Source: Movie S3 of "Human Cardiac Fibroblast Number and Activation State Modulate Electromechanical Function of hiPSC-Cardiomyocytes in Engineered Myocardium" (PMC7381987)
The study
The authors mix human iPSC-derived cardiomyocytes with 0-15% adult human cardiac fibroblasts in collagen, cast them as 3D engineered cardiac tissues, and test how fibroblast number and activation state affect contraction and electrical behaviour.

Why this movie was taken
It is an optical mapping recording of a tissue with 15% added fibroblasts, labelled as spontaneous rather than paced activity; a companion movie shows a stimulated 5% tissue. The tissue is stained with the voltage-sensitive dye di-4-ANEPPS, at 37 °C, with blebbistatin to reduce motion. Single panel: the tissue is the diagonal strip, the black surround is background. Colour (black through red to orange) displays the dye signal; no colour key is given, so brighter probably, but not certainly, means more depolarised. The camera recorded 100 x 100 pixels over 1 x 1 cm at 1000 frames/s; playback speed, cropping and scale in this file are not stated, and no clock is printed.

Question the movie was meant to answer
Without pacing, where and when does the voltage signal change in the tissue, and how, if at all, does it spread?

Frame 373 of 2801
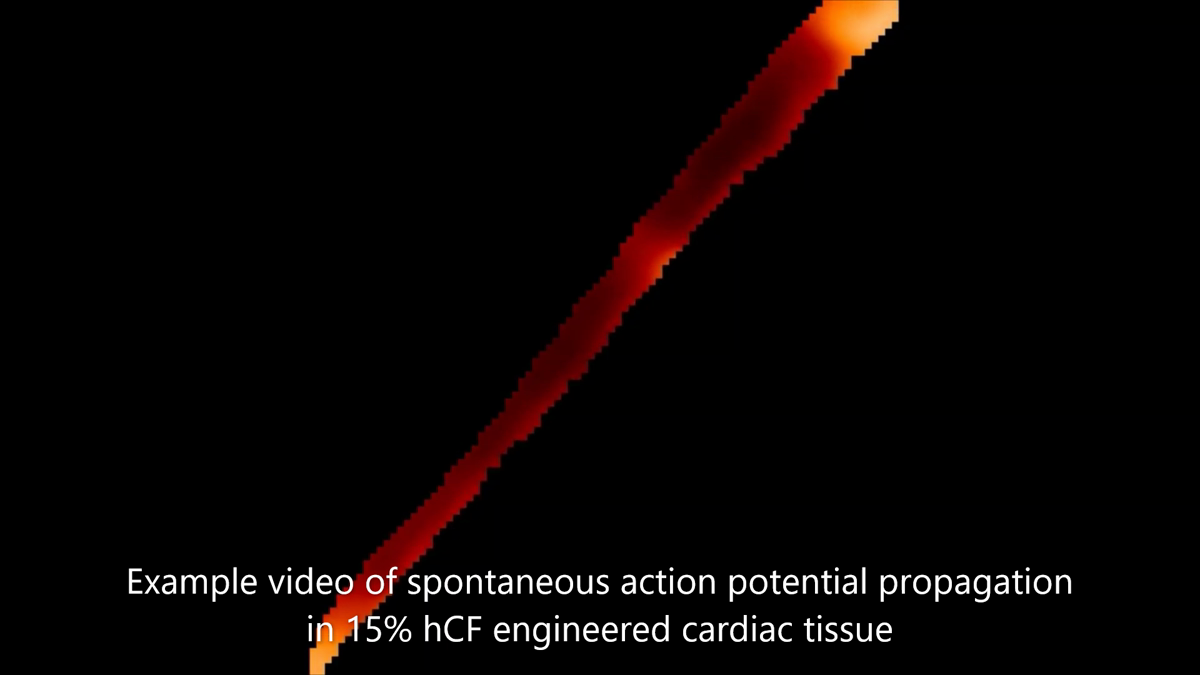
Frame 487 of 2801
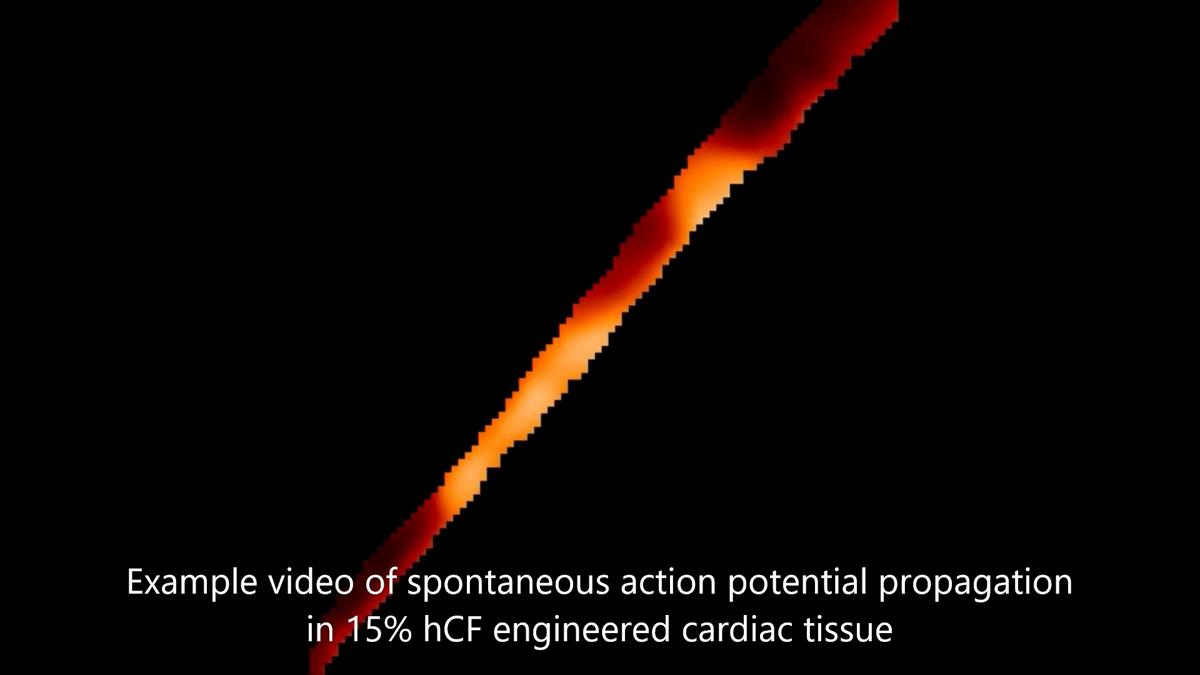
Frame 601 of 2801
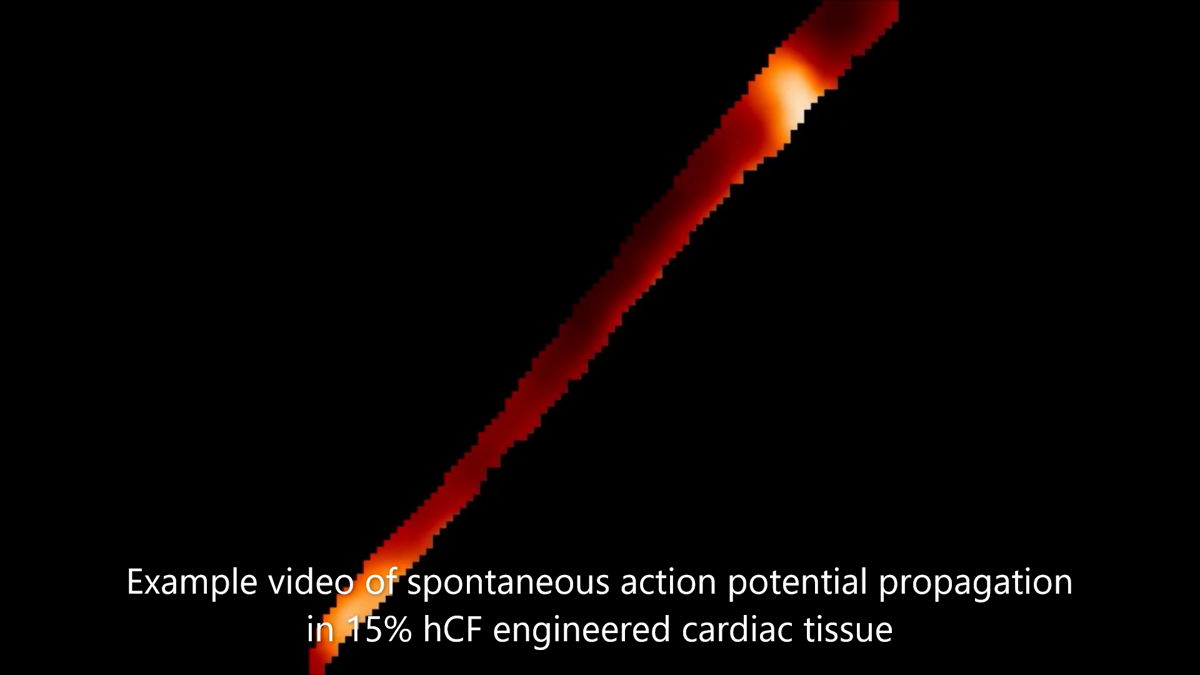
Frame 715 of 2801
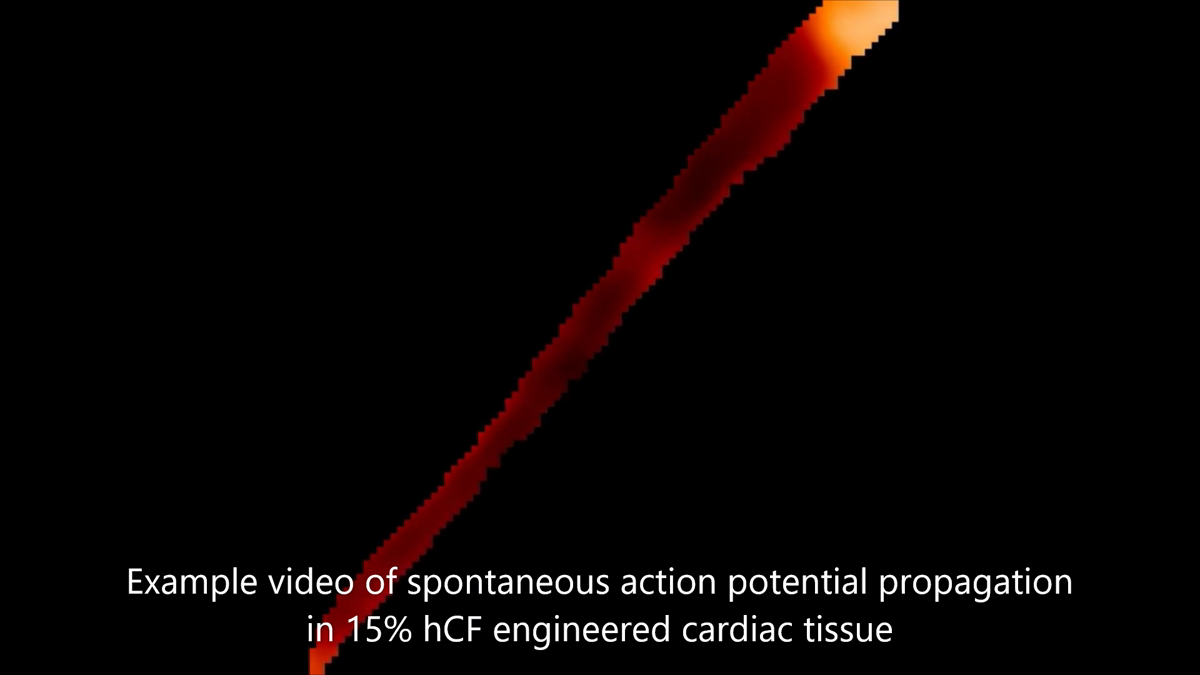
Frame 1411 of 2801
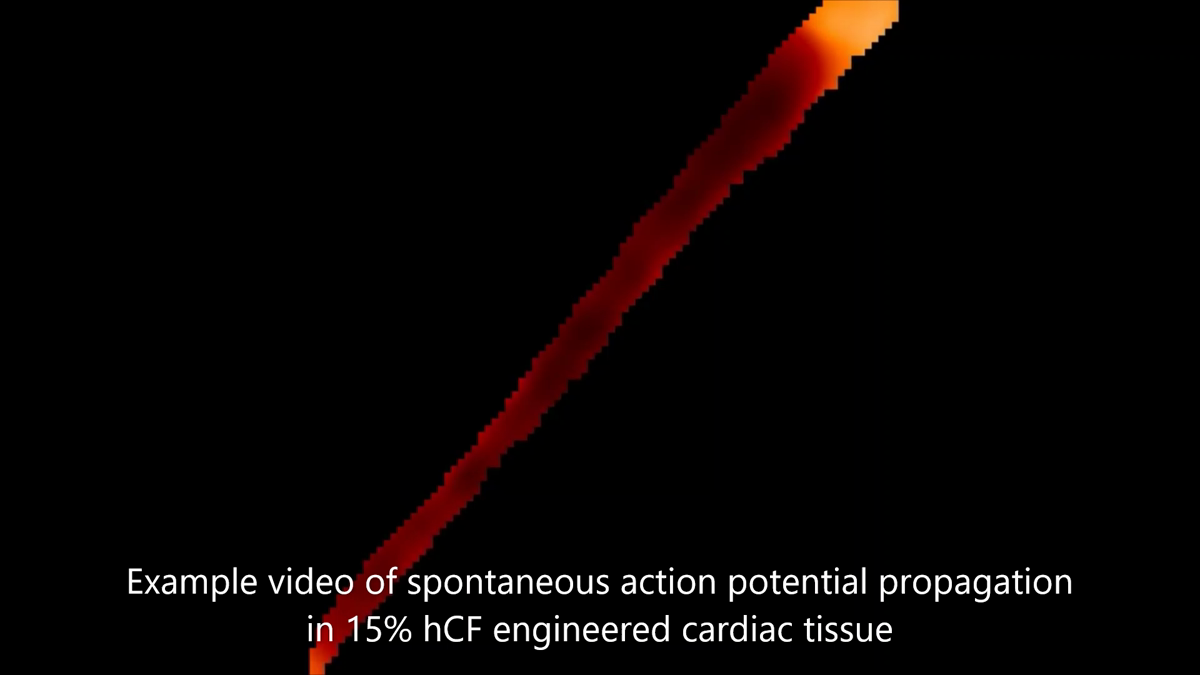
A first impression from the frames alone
A second activation site joins exactly every other beat of a regular pacemaker. The frames show one pacemaker firing at the same place in all eight beats. In beats 2, 4, 6 and 8 only, myocytes in the narrow half also activate ahead of the oncoming front, so two excited zones merge. In beats 1, 3, 5 and 7 a single front crosses the same tissue alone. The kymograph through the wider half shows one similar sloping band per beat, so the alternation is confined to the narrow half. The background mentions only spontaneous propagation. Candidate mechanisms (inference) are 2:1 conduction in a deep or far-side path, or a latent focus locked near 1:2 to the pacemaker. Fibroblast clusters could create either, but a single tissue cannot show that.

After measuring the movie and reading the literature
Second pacemaker site fires every other beat
In one spontaneously beating strip of engineered human heart tissue, one spot starts all eight recorded beats and a second spot fires early in beats 2, 4, 6 and 8 only, a pattern the paper's own space-time plot already marks with asterisks.

A strip of human iPSC-derived heart muscle with 15% added cardiac fibroblasts beats on its own. The first reader saw one pacemaker on every beat and a second site joining every other beat. The pixels confirm it: 4 of 4 even beats, 0 of 4 odd beats, in one tissue.

I collapsed the strip into a space-time plot and timed the half-upstroke in every bin. The primary site fires at intervals of 342-355 frames without alternation. Two-thirds of the way from the wide end, the tissue fires 130-135 frames later in odd beats but 58-77 frames later in even beats. In even beats this is a true local minimum, 14-22 frames ahead of the collision point; it survives three thresholds and two smoothings. The advance carries to the narrow end. The patch is real excitation: it rises sharply, drives tissue downstream and, being premature, is smaller and shorter. The paced 5% tissue shows one steady front, a weak control with two beats.

The mechanism is inferred, because the deciding tests (other face, pacing, cutting) cannot be run. A second focus in near 1:2 relation is best supported (about 0.6). Its self-firings are 699, 691 and 684 frames apart, slightly under two primary cycles, so it gains on the pacemaker. Several measurements limit this. The primary cycle shortens too, and the gain accelerates, unlike two constant clocks. The site fires 274-293 frames after an odd wave but stays silent for 407-411 frames after its own beat, so a simple resettable pacemaker fails. A protected clock at half the interval also fails (0 of 3 predicted firings). The focus must be shielded with a long period, phase-modulated, or triggered by odd beats. A hidden path conducting 2:1 (about 0.25) would be nearly twice as fast as visible tissue yet block where visible tissue conducts; it is not excluded. Side-to-side timing at the second site does not settle where it starts. A fibroblast cause is untested.

The source paper already plots this. Fig 4j is the space-time plot for Movie S3, with asterisks at the upper origin on every beat and at a lower origin on alternate beats only; Fig 4h trace F alternates short and long intervals; the caption names two places of origin. The text says 'multiple sites' and likens them to PVCs, without stating the alternation or its mechanism in the passages read. Its alternans figures concern force and calcium under pacing. Related dynamics, modulated parasystole with 2:1 locking, are described with human iPSC-cardiomyocyte spheroids and patient records; myofibroblast-induced ectopy is known.

Verdict: a correct observation, already displayed by the authors. What is left is a timing detail, four firings long, that hints at a drifting focus and cannot prove it.

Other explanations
1. 2:1 conduction through a deep or far-side path (about 0.25). For: gives exact alternation with no second clock; one face seen. Against: over bins 28 to 48 it would take 58-77 frames, about half the visible front's 130-135, yet fail at a cycle near 350 frames although visible tissue conducts local intervals of 266-290. Its delay also shortens by 19 frames. Not excluded.

2. Beat triggered by the preceding odd beat (included in the 0.6 as one kind of focus). For: coupling 289, 293, 280, 274 frames, after a long local rest. Against: no visible afterdepolarisation or ramp, a weak test because the colour floor and smoothing could hide one. Coupling spread (19 frames) and self-firing spread (16 frames) do not decide.

3. Local re-entry or echo of the odd wave (about 0.1). For: every early beat follows an odd wave. Against: no returning wave is visible between beats, and the narrow end fires after bin 48, not before. Hidden local re-entry is not excluded.

4. Artefact (motion, smoothing, spliced frames, display scaling; about 0.02). Against: sharp upstrokes, downstream tissue advanced by about 55 frames, primary side unchanged, stable over thresholds, no duplicates, and the same pattern in Fig 4h/4j.

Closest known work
Nearest: PMC7381987 (opened; source): the same recording, with the alternate second origin starred in Fig 4j. Left over: only the explicit 4 of 4 / 0 of 4 count and the timing analysis.
PMC12900431 (opened): phase resetting of hiPSC-CM spheroids and modulated parasystole, with N:M locking including 2:1 and bigeminy in patients. Same class of dynamics; uses stimulated spheroids, ECGs and models, not two foci in one engineered strip.
PMC5081362 (opened): simulation; states that myofibroblasts slow conduction and induce density-dependent ectopic activity (citing Miragoli 2006, 2007). Candidate cause, not the alternation.
PMC13710728 (opened): engineered heart tissue with ectopic triggered beats and re-entry under drug-induced long QT; no 1:2 focus in the passages read.
PMC13387363 (opened): engineered tissue with hiPSC fibroblasts; abstract reports reduced arrhythmogenicity, the opposite direction.
PMC4452796 (opened): changing activation sites in rat monolayers; no strict alternation in the passages read.
PMC10692837 (abstract only): fusion of sinus beats with late ectopic bigeminy can resemble 2:1 block or parasystole.

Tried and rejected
Diastolic ramp at the second site: none seen, but none at the primary site either, so uninformative. Slower upstroke at the second site: not different at 5-frame sampling. Primary-site rate alternation as driver: absent. Simple reset pacemaker, and protected clock at about 345 frames: contradicted. One-edge origin: side-to-side differences at bins 46-51 are 2.8, 17.0, 6.9, 4.9 frames in even beats and 11.8, 0.4, -4.7, 4.2 in odd beats; all four even values favour the same (upper-left) side, but they overlap the odd values, so a lateral or deep origin is undecided. Failed runs: a check (memory) and the end of a check (data type), redone in checks.

